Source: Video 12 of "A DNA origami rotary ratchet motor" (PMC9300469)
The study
The authors build a nanoscale rotary device from DNA origami (a pedestal, a triangular platform with obstacles, and a 550 nm rotor arm on a pivot), fix it to a glass coverslip and track single arms by TIRF microscopy, with or without an alternating electric (AC) field along a fixed axis. There are no cells.

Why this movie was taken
This variant has a single-stranded DNA loop joining pedestal and arm at the pivot, intended as a torsional spring. Left: raw fluorescence of one particle; dyes label the arm tip, the yellow cross is its tracked position, and printed text gives the field state and the authors' name for the phase. Right: cumulative angular displacement (degrees) against camera frame (0 to 14,000); dashed lines near frames 1,000 and 8,500 presumably mark the field being switched on, then off. Recorded at 250 frames per second, 56 s in total; exported with frames skipped. The spring buffer contained 30% sucrose. Voltage and frequency for this clip, and a scale bar, are not given.

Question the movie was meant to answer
How does the arm's angle change over time with the field off, on and off again?

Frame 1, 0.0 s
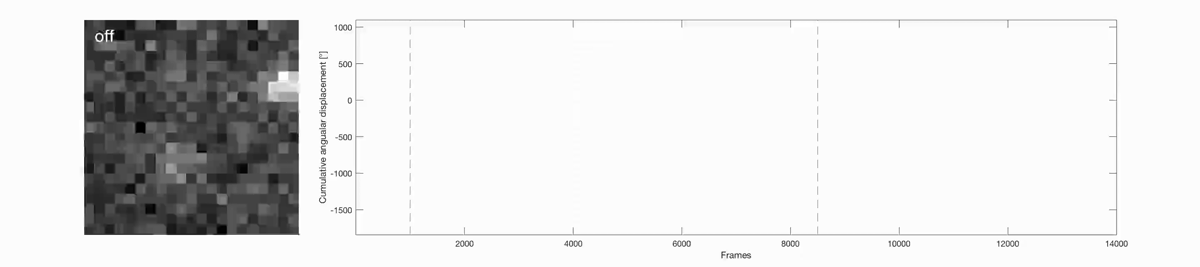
The system is a single DNA origami rotor fixed to glass: a pedestal, a triangular platform whose obstacles stand in the arm's path, and a 550 nm arm turning on a pivot. At this scale, water collisions drive all motion when no field is applied, so a free arm should diffuse in angle, lingering between obstacles and hopping past them by thermal chance. DNA is negatively charged, so an AC field pushes the arm back and forth along one axis. That alternation favours no direction of rotation by itself; net turning would require an asymmetry in the landscape set by obstacles and field axis, as in a Brownian ratchet.

Here a single-stranded DNA loop also bridges pedestal and arm. If rotation winds it up, stretching should cost the strand entropy and build an opposing torque, which could drive unwinding once the field stops. The sucrose probably slows the arm through added viscous drag.

The device is now in its field-off state, with no angle yet plotted. A faint, diffuse patch of dye signal probably marks the arm tip, while the brighter spot at the field's edge may be a neighbouring particle. One frame cannot show whether the arm is diffusing or held by the loop.

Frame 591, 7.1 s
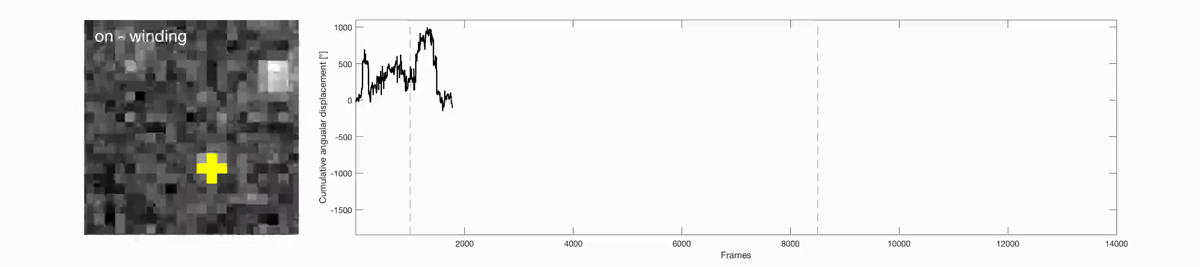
Without the field, the arm diffuses and is not clamped: over the first 4 s its angle swings up by nearly 700°, falls back almost to its start by 1 s, then wanders up to 500–600° and down again. Swings of this size are plausible for thermal motion of so long an arm, even in sucrose. However, about a full turn of the first rise is added within 0.1 s while the tip hardly moves, so it is either a very fast spin or a miscount. The slower second wander is the safer guide, and it suggests that the loop leaves at least about a turn and a half of slack near rest. Its staying within that range may reflect a weak restoring torque, but 4 s is too short to tell this from chance.

Once the field is on, the arm climbs to nearly 1,000°, then reverses by about the same amount in under a second and hovers near zero. The frames are labelled "winding", yet no sustained direction has appeared. Noise probably still competes with any directional bias, or the loop may have pulled the arm back. About a turn of this fall again comes as one 0.1 s step that the dim tip's position does not match well, so some of the rotation may be false.

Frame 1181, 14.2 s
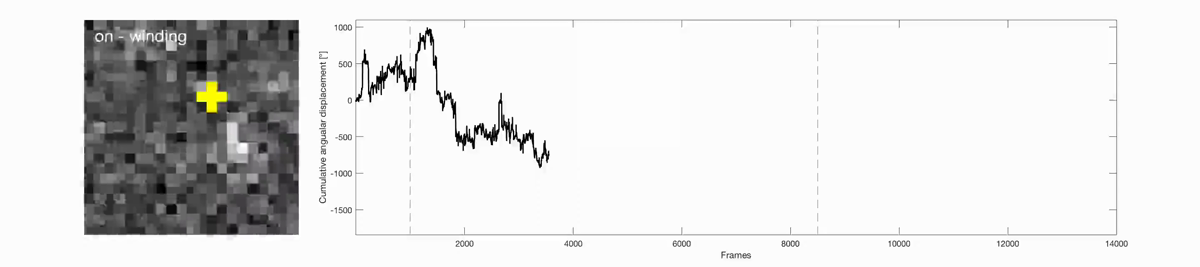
With the field on, the arm now works its way in the negative direction, well outside the range it explored when free. It drops from near −100° to about −600° within a second, then holds near −500° for over 2 s. After a brief excursion it creeps down to about −900° before easing back slightly. That is roughly three net turns since switch-on, the first sign of a directional bias, so the earlier positive climb was probably a fluctuation.

The advance slows after the first drop, as expected if the loop is tightening and resisting, though obstacle dwells or chance would look similar. Near 10.6 s the arm backtracks some 500° and soon returns most of the way, which could be a thermal slip helped by the loop's pull. A tracking slip is also possible: the tip goes unmarked at 11.8 s, and a brighter signal, perhaps the neighbour, lies close to it at 14.2 s. Only the field-off phase can test for stored torque.

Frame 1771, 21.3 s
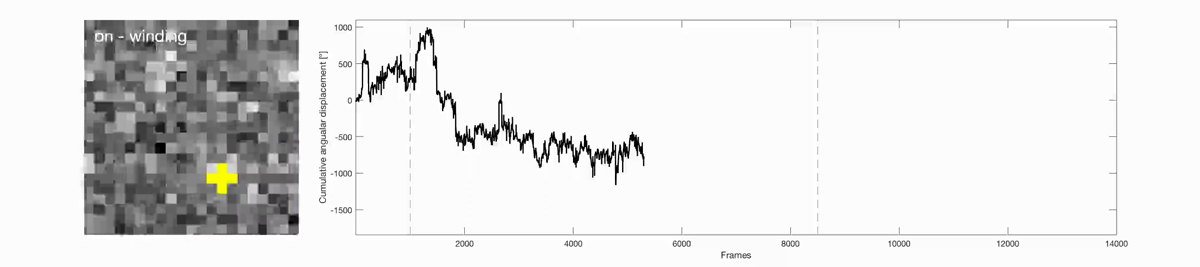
The arm has nearly stopped gaining turns though the field is still on, as expected if the drive is approaching balance with an opposing torque from the wound loop. It ends near −870°, little beyond where it stood at 14.2 s, after wandering mostly between about −500° and −1,000°. It dips to roughly −1,050° near 17.5 s and −1,150° near 19 s, but gives each gain back quickly, and by about 20.5 s has slipped back to near −450° before turning negative again.

Thermal kicks probably carry the arm over obstacles both ways, while the field's bias keeps it wound about three turns from where it stood at switch-on. Repeated returns to this band favour a balance of torques over free diffusion, but a weak drive with long obstacle dwells would also give slow progress, and the dim tip still leaves room for tracking slips. The stall therefore supports the spring idea without proving that torque is stored.

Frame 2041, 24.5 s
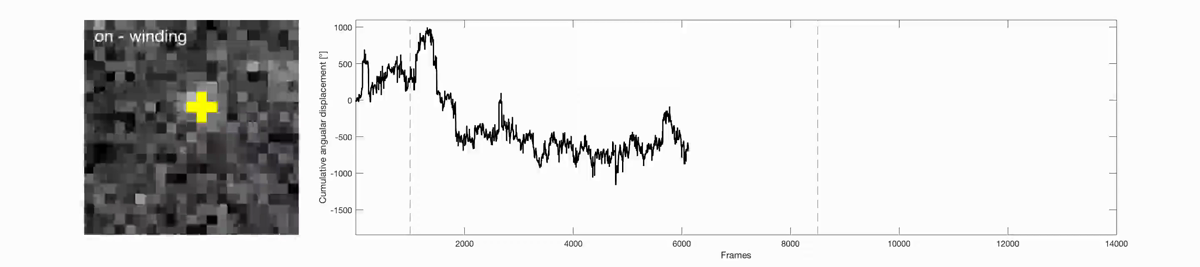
The arm's recorded angle briefly loses about a turn and a half of winding, then returns, so the wound state recovers whether or not all of that slip was real. After hovering near −600°, the angle rises to about −100° between roughly 22.5 and 23 s. It then works back over about 1.3 s, dipping to near −850° before ending around −650°.

A fast release and slower rewinding would suit a thermal kick over an obstacle helped by the loop's pull, followed by the drive working against that pull. However, the fastest part of the rise, about one turn in 0.3 s, happens while the tip is seen on the same flank of the device each time, and the tip was briefly unmarked at 22.3 s. The arm may have spun once very quickly, or a turn was miscounted. A single miscount would leave a lasting offset, so the return to the same band would then need a second error or real rewinding. The slip near 10.6 s also reversed quickly, so the asymmetry may be chance. This gives some support to a preferred wound range, but not to where the opposing torque comes from.

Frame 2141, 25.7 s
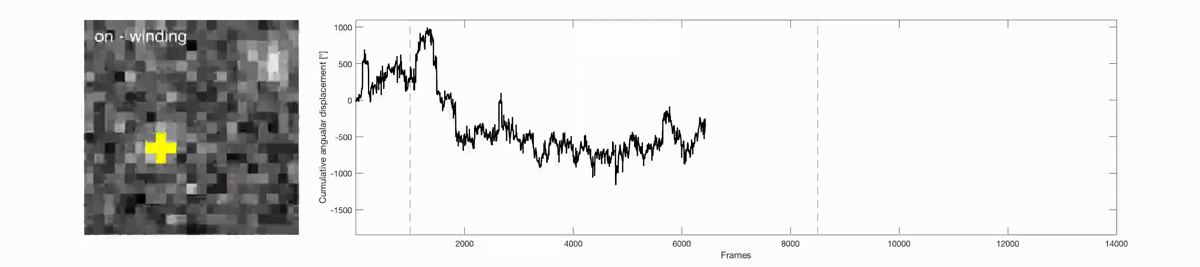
The arm gives back about one turn of winding even though the field stays on, so its hold on the wound range is loose. From roughly −700° at 24.6 s it climbs to about −450° by 25.1 s and near −250° by 25.3 s, then fluctuates mostly between about −250° and −430° up to 25.7 s. Between 24.9 and 25.1 s the tip crosses from one side of the device to the opposite side. By 25.3 s it has swept further round, and it then rocks back and forth over somewhat under half a turn on a third flank, so it is not caught at one angle.

A quick crossing followed by rocking would suit a thermal escape from one obstacle-bounded region into another, with the loop's pull perhaps favouring unwinding. The tip is marked in nearly all frames, well away from the brighter probable neighbour, so mistaking one for the other is less likely than before. Coming so soon after the last slip, this backtrack weakens the earlier case for a firmly preferred range, and drive, spring and chance remain hard to separate.

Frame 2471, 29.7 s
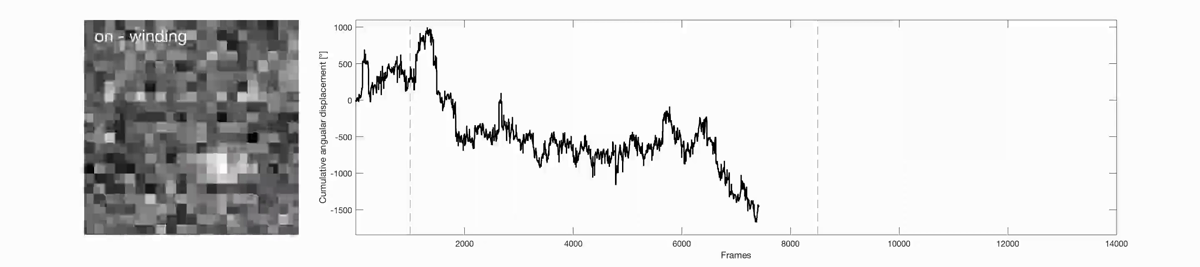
The field-driven arm now breaks out of the range where it had lingered and winds roughly three more turns in the negative direction. It falls from near −450° to about −1,300° by 27.7 s, then advances more slowly. After a brief backtrack to near −1,050°, it reaches about −1,650° just before 29.7 s and eases to around −1,450°. That is nearly five net turns since switch-on.

This weakens my earlier reading of the stall as a balance between drive and loop: the loop evidently had not reached its limit, and long obstacle dwells or a weak bias explain that plateau as well. The slower advance and partial recoil now would suit a tightening strand, but chance could do the same.

Close to a turn of the fall comes in one fast step near 26.6 s while the tip hardly shifts, so that turn could be a quick spin or a miscount. The other two come in smaller moves with the tip seen all round the device, so one miscounted turn cannot explain the winding. A brighter signal near the tracked tip at 27.7 s, and one left unmarked at 29.7 s, mean further tracking errors remain possible.

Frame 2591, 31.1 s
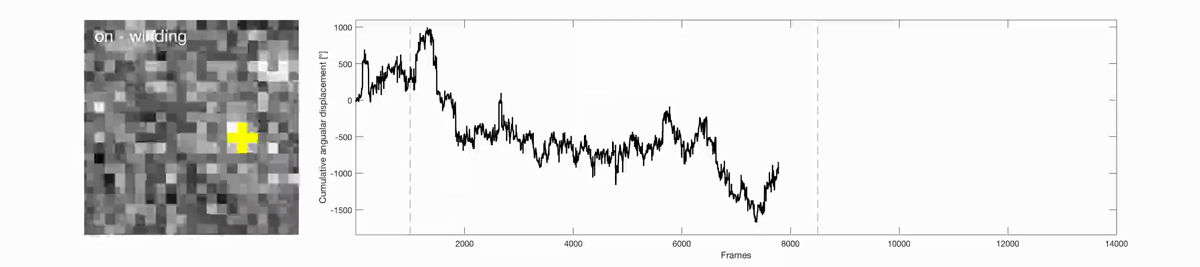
The arm now gives back about two turns of winding while the field stays on, so the deeply wound state does not last. After a last dip to around −1,600°, it climbs quickly to near −1,150° by about 30.3 s, hovers there, dips slightly, then rises to around −850° at 31.1 s. The tip is marked on different sides of the device along the way, as expected for an arm sweeping round rather than rocking in one place.

This recoil is faster than the winding before it, which would suit a stretched loop pulling harder the further it is wound, with pauses where obstacles hold the arm. The return to the earlier plateau partly restores the idea of a drive–spring balance that I downgraded at 29.7 s. However, the unpowered arm made swings of nearly this size, so chance remains possible. In some frames, little signal shows around the tracked tip, so individual steps are uncertain.

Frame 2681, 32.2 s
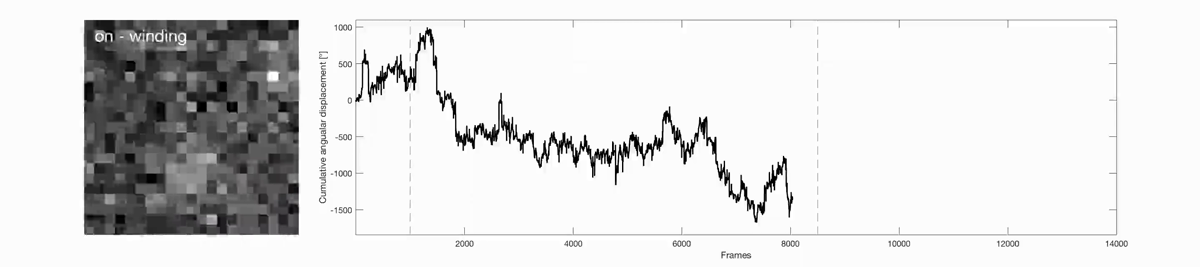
The arm rewinds more than two turns in about 0.4 s, with the field still on, so its unwinding at 31.1 s was not a lasting release. It first drifts up to near −750°, then plunges through about −1,300° at 31.8 s to about −1,600° by 32.0 s, and recoils to around −1,350°. The tip moves from one side of the device to nearly the opposite side during the plunge, as expected for an arm sweeping round.

Field bias and a run of favourable thermal kicks probably acted together, carrying the arm past several obstacles. This corrects my suggestion that recoil is faster than winding: winding can be just as quick, so speed alone is no sign of a spring. Turning back near −1,600° a second time might mark where the loop tightens, but two visits are weak evidence. One miscounted turn could not produce the whole drop, though several during fast motion could; at 32.2 s the tip is unmarked, with only a diffuse patch of signal.

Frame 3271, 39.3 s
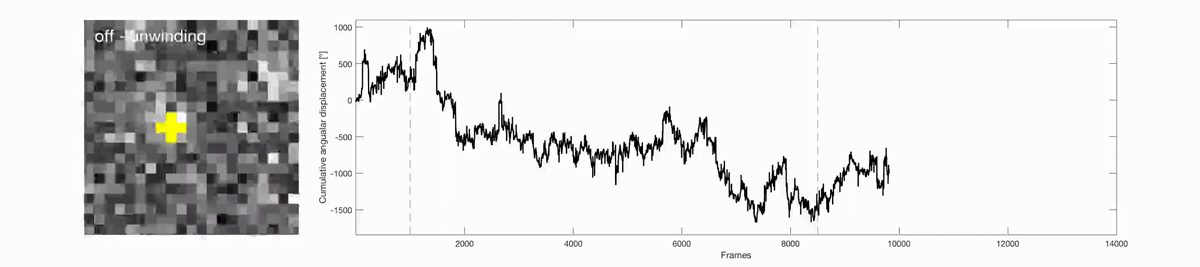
With the field off, the arm loses about two turns of winding, as expected if the stretched loop is pulling it back. Before switch-off at 34 s, it recoils to near −1,050°, then winds to near −1,650°, its third turn-around close to this depth, which modestly strengthens the case for a winding limit. The upturn begins at or just before switch-off; the arm then climbs, with small reversals, from near −1,500° to about −750° by roughly 36.6 s.

The unwinding then stalls: the arm wanders between about −700° and −1,250° and ends around −900°, still more than two turns below its range before the field came on. A loop's pull should weaken as it slackens, so obstacles may now hold the arm against it, while thermal kicks drive the fluctuations. However, the free arm made comparable swings at the start, so chance could explain this rise. A continued drift toward zero would be stronger evidence of stored torque; tracking of the dim tip remains uncertain.

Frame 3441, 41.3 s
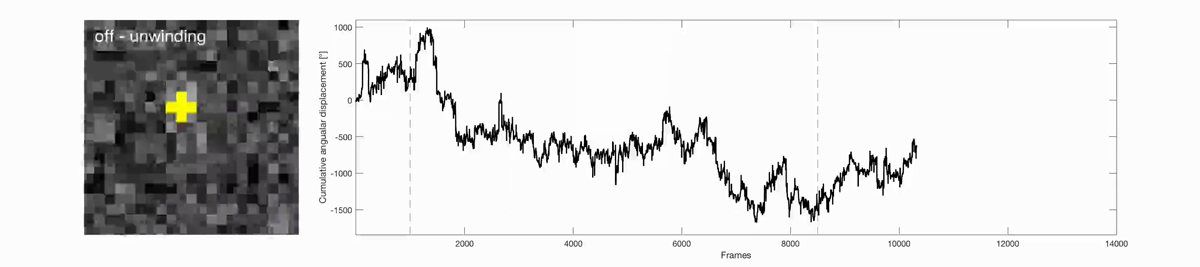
With the field off, the arm resumes unwinding after its stall, as expected if the loop still pulls in that direction. It first lingers between roughly −1,000° and −1,100° until about 40.2 s, climbs to near −850° by 40.4 s and hovers there for some 0.4 s, then rises to about −550° by 41.1 s before easing back to near −700°. That peak is slightly beyond the highest point reached earlier in this unpowered phase. Meanwhile the tip appears at widely separated positions around the device, as expected for an arm sweeping round rather than trapped at one angle.

The pauses followed by quick advances would suit thermal escape past obstacles, with the loop probably biasing which way the arm goes. Net unwinding since switch-off reaches about two and a half turns at the peak, which modestly strengthens the case for stored torque. However, the arm is still about two turns below its range before the field, and free diffusion could produce this advance.

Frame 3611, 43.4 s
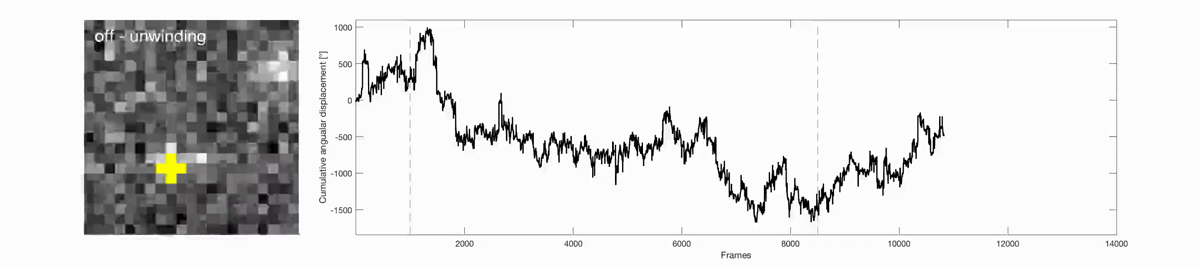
With the field off, the arm's recorded angle unwinds by more than another turn, then partly rewinds, so any pull from the loop now competes with thermal kicks of similar effect. It climbs from near −700° to about −200° within 0.4 s, slips back to around −700° by 42.4 s, then recovers and fluctuates between about −250° and −500°. Most of the climb is a step of about one turn in 0.1 s, before and after which the tip is seen in nearly the same place, so it was either a very quick spin or a miscount. Later the tip is marked on several sides of the device, so the arm is still sweeping round rather than caught at one obstacle.

At its peak the arm comes within about 200° of the range it explored before the field. A loop regaining slack should pull more weakly, which would suit this larger back-and-forth near the top. Net unwinding is now nearly three turns, in successive advances, which fits stored torque. Yet the unpowered arm typically shifts by some 200–250° in a second, which would spread it by about two turns over the 9 s since switch-off, so free diffusion remains possible. Settling near the original range would be the stronger test.

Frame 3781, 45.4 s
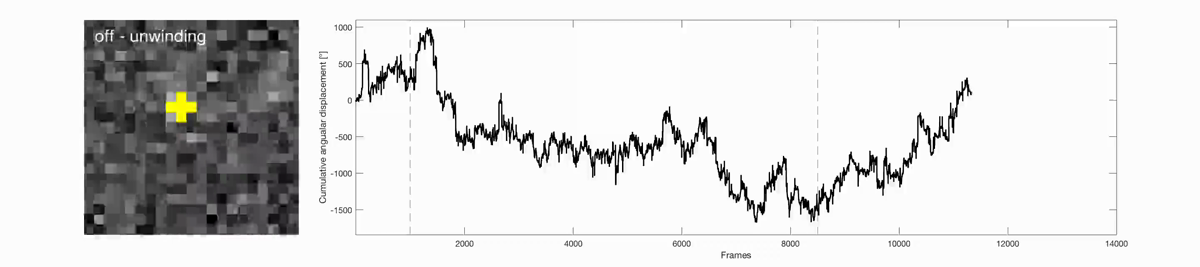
With the field off, the arm unwinds about two more turns and reaches the range it explored before the field came on, as expected of a loop relaxing toward its slack state. From near −450° it pauses briefly, climbs past about −100° by 44.1 s, passes zero by 44.4 s and reaches roughly +300° near 45.0 s, then eases back to about +100°. The tip is marked on several sides of the device along the way, so the arm is still sweeping round.

The loop probably biases thermal hops past obstacles toward unwinding, although the pull should be weakest here. Five turns regained at the peak, about 11 s after switch-off and close to the angle at switch-on, is the best evidence so far for stored torque. At a typical 200–250° per second, unbiased diffusion would spread the arm by only about two turns in that time, so a gain this large by chance would be unusual, though one trace cannot rule it out. Miscounted turns also remain possible with so dim a tip. If the loop sets the rest position, the arm should now fluctuate around this range rather than keep climbing.

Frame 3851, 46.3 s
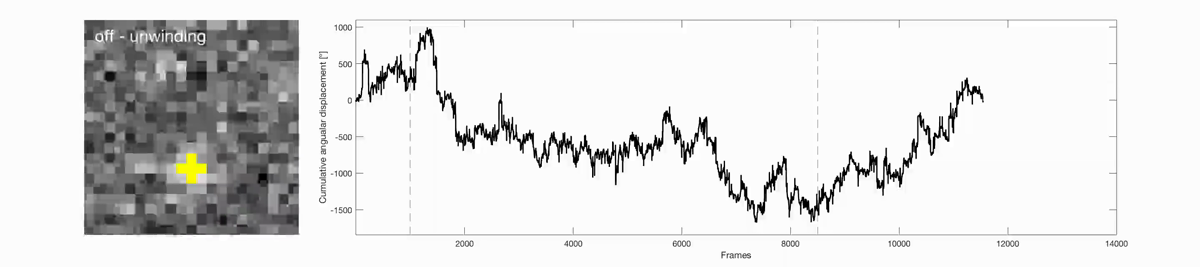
The climb has stopped: with the field still off, the arm lingers inside the range it explored before the field came on, as the last note predicted for a loop near its slack state. It holds at about +100° to +150° until roughly 46.0 s, then slips back toward zero by 46.3 s. The tip stays on one side of the device during the hold, with only small shifts, then swings round to nearly the opposite side, so the late drop matches a real sweep of somewhat under half a turn.

The hold probably reflects the arm rattling between obstacles, and the slip a thermal hop past one. Near rest the loop should pull too weakly to choose the direction. However, a hold of about half a second is no longer than obstacles alone could cause, and the stall near −900° after switch-off lasted longer. Staying in this range for the remaining 10 s or so would be the better test of a spring-set rest position.

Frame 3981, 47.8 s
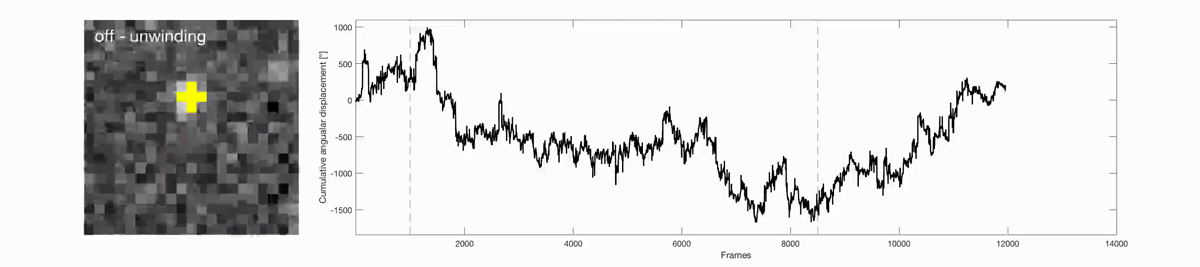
With the field off, the arm now fluctuates around its starting angle instead of unwinding further, as expected if the loop is near slack and exerts little net torque. It slips just below zero, to around −75° by 46.8 s, then rises by nearly a full turn to roughly +250° around 47.3 s and eases to about +150°. Meanwhile the tip passes from one side of the device through an intermediate position to nearly the opposite side, which fits a sweeping arm, and ends close to the angle of its earlier hold.

That return probably reflects a position favoured by the obstacles, reached by thermal hopping. For almost 3 s since the peak near 45.1 s, the arm has stayed between about −75° and +300°, mostly within its range before the field. This modestly supports a spring-set rest position, but the unpowered stall while still wound lasted about 4 s, so obstacles and slow diffusion could also explain it.

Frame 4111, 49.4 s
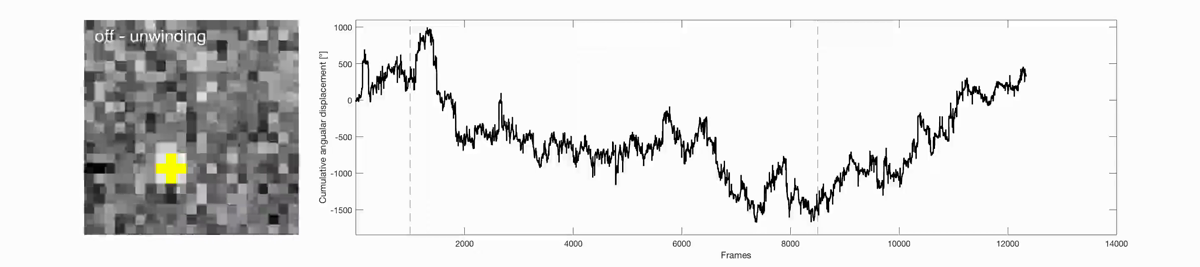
With the field off, the arm stays near its pre-field range, then moves about half a turn further in the unwinding direction, deeper into that range. It fluctuates mostly between about +100° and +250° until roughly 48.8 s, with the tip repeatedly on one side of the device, probably held loosely between obstacles. It then rises to near +450° by 49.2 s and eases to around +350°, as the tip crosses to well over a third of a turn away and back.

My last note treated the starting angle as the likely rest position; this rise makes somewhere near the middle of the pre-field range, roughly +300° to +400°, at least as plausible. A slack loop would allow such a move, which thermal hopping alone could also produce. The tip sits in the same place just before 49.0 s and again just before 49.4 s, and the plotted angle at those moments is also nearly the same, so this excursion out and back is probably real. Four seconds near the old range modestly favours a spring without excluding slow diffusion.

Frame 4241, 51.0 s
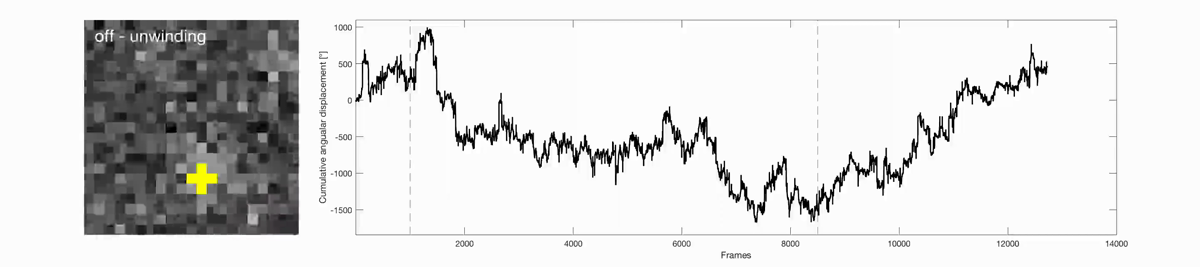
With the field off, the arm overshoots and comes back, as expected if the loop resists winding in either sense around a slack middle. From about +300° it jumps to roughly +750° near 49.7 s, slightly above its pre-field maximum, falls to around +350° by 50.2 s, then fluctuates mostly between about +350° and +500° up to 51.0 s. During the jump the tip appears on the opposite flank of the device and is back near its starting place 0.1 s later, matching the plotted angle, so the arm probably made one real, fast turn.

The jump was probably a run of thermal hops, with the loop perhaps helping the return. The fall is less certain: the tip is unmarked at 49.8 s, and its later positions do not follow the plotted angle closely.

Hovering near +400° favours the middle of the pre-field range as the rest position, rather than the starting angle I suggested at 47.8 s. Still, the slow climb since 46.3 s could also be diffusion.

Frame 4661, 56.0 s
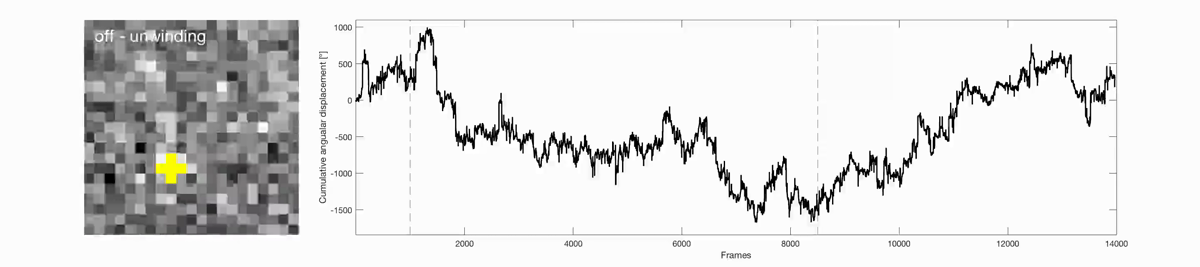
With the field off, the arm's recorded angle swings almost three turns back toward the wound side and recovers, as expected if a slack loop sets only a broad resting range, although part of this swing is doubtful. The angle first drifts up to about +600° by 52.6 s, drops to near zero by about 53.3 s and to around −350° near 54.0 s, then returns to about +100° within half a second. After hovering near zero, it rises to roughly +500° and ends near +250°. The tip appears on several sides of the device, so the arm still turns freely.

Thermal kicks may have driven the drop, with the loop perhaps helping the return. However, the tip is unmarked through most of the first fall, between 52.7 and 52.9 s. The later dip below zero begins and ends with a step of about one turn, in opposite directions, while the tip hardly moves; this would suit a turn miscounted and then cancelled, or two very fast spins. The dip is therefore weak evidence of how far the slack arm can wander, though even without it the arm ranges too widely to fix a rest position near +400°.

Still, the arm gained about five turns after switch-off, then stayed around its old range for some 11 s, which favours stored torque over free diffusion. One trace with a dim tip cannot prove it.

